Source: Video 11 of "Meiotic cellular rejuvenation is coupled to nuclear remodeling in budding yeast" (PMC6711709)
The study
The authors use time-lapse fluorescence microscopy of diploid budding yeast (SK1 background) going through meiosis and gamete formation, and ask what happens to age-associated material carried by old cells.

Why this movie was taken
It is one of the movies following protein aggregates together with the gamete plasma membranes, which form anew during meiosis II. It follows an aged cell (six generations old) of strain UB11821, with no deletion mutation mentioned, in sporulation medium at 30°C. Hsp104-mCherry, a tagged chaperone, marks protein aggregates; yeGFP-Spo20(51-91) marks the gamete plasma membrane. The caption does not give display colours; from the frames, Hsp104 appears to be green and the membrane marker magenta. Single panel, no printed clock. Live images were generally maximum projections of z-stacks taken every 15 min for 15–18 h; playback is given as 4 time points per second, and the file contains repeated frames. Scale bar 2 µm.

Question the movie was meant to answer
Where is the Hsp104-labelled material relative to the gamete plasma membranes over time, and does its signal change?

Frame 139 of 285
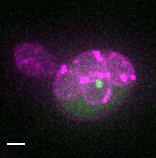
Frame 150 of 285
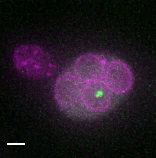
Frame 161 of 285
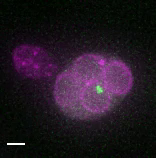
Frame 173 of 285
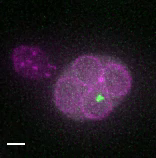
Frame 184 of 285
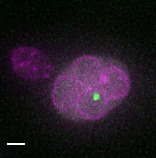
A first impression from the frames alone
The mother is dismantled in two separate steps, staying inflated for about 3.5 h between them. Seen: between 139 and 150 the Spo20 clumps and then the mother's outline are lost and the two diffuse signals mix, but her projected size hardly changes. Between 251 and 257, in one step, her projected area drops by about a fifth and both channels brighten between the gametes. Inference: failure of internal compartments and loss of turgor are separable, so her plasma membrane or wall probably kept an osmotic barrier for hours after vacuolar hydrolases were released. The second step could be final membrane failure, or water loss once osmolytes leak or are taken up by the gametes. A delayed, switch-like collapse suggests a threshold, not gradual digestion.

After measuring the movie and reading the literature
Yeast mother cell shrinks hours after digesting herself
In this spore-forming yeast cell, and in two others filmed for the same paper, the mother stays nearly full-sized for about 3.5 to 4 hours after her leftover contents are lost or mixed, then shrinks around her spores within one 15-minute step, with brighter fluorescence between them.

What cannot be claimed comes first. No movie here combines a vacuole marker, a membrane-impermeant dye and a volume measure in a cell that shrinks. The osmotic barrier, turgor loss and threshold proposed by the first reader are therefore untested. The one aged cell with a marked vacuole, Video 13, loses about 10% of its area at lysis and shows no later step in 5.3 h.

What is seen is still clear. When yeast makes spores, the mother digests what she leaves outside the gametes. In Video 11, imaged every 15 min, the membrane clumps vanish at frame 143. One image later her outline is lost and her separate cytoplasm fills with signal. She then stays nearly the same size for 14 images, 3.5 h. Between frames 251 and 258 her edge moves inward in one image and bright wedges appear between the gametes in both channels, while the neighbour is unchanged.

The amount of shrinkage is less certain. An adaptive outline gives 22%, a steepest-edge measure 10% to 30%, and a fixed level 5.5% or no step, because brighter gaps cast a halo. 'About a fifth' is plausible, not exact.

The late step appears in 3 of 6 main cells: Videos 11, 10 and 1. Delays from clump or aggregate loss are 3.5 to 4 h. Video 1 carries a different label, so it is not a quirk of the membrane marker. Its nuclei do not move closer together, so the mother closes onto gametes that stay in place. Videos 4 and 12 are ambiguous.

The best reading is late ascus maturation. Retained protein concentrated by loss of water would explain the brightening, but projected total signal rises 14-24%, so no balance can be drawn. A wall that holds shape and then gives way fits as well as membrane failure. An outside trigger is not excluded: two Video 12 cells brighten in the same image, though one is cut by the frame and its change is within scatter.

The paper shows the collapsed state in Figure 6C-D without comment in the passages found. Keyword reading of PMC10890087 and PMC9754704 found nothing on it; the sporulation reviews could not be opened. Collapse around spores is, from memory, textbook. What remains is a modest timing detail in three cells.

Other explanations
Mechanisms of a real step (not exclusive of one another; none tested):
1. Final failure of an osmotic barrier or loss of turgor, the first reader's view (35%). For: size held, then sudden fall. Against: the mother's Spo20 outline is already lost at 150-153, so an intact plasma membrane afterwards is not shown. Missing test: impermeant dye.
2. Stiff wall holding shape without turgor, then wall softening or recoil (30%). Not excluded. Missing test: wall mutant or osmotic support.
3. Gametes drawing in the water (10%). Against: the whole ascus shrinks, so fluid leaves it; gamete volume was not measured.

Alternatives to development:
4. An outside event (light, medium, pressure) that collapses mothers already lysed (15%). For: in Video 12 the upper-left cell (p95 130 to 159) and the top-edge cell (128 to 144) brighten in the same image, 289 to 296, while the central cell does not (142 to 140). The top cell is cut by the frame and its change is within its usual scatter. Collapse also comes late in all three movies (frames 255, 289, 304). Unlysed neighbours staying unchanged does not exclude this.
5. Focus, drift, display or threshold artefact for the whole event (5%). Against: edge moves visibly, neighbours unchanged, three movies. Threshold effects do bias its size.

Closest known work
Nearest opened: PMC6711709. Same cells, and its Figure 6C-D shows the end state. What is left as new is only the timing: a late, sudden step separated by hours from loss of internal boundaries in three cells.

PMC10890087 (opened by keyword): meiotic cytokinesis review; no passage on mother-cell collapse. PMC9754704 (opened by keyword): NPC remodelling in meiosis; no such passage.

Not opened: Eastwood 2012 and Eastwood and Meneghini 2015 (mega-autophagy, cited in PMC6711709); PMC7529410 (ESCRT-III and NPC sequestration). PMC3213374 and PMC1306805, believed to be sporulation reviews, were not in the open collection. From memory, collapse of the mother around spores to form the ascus is textbook knowledge; an unchecked lead.

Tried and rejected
A precise '-22%' was rejected: fixed levels give -5.5% or no step in Video 11 and -8.1% or none in Video 10; log-gradient edges were too noisy and missed the step in Video 10 and Video 11 green. A volume or concentration balance was dropped because projected signal rises. A fixed delay was rejected by Video 13. Video 12 central cell: gradual area decline confounded by fading. Video 4: nuclear spread drops at 341-349 and 409-416, but no outline marker, so rotation is not excluded. Nuclear spread in Video 1 as an independent size measure came out against shrinkage between gametes.

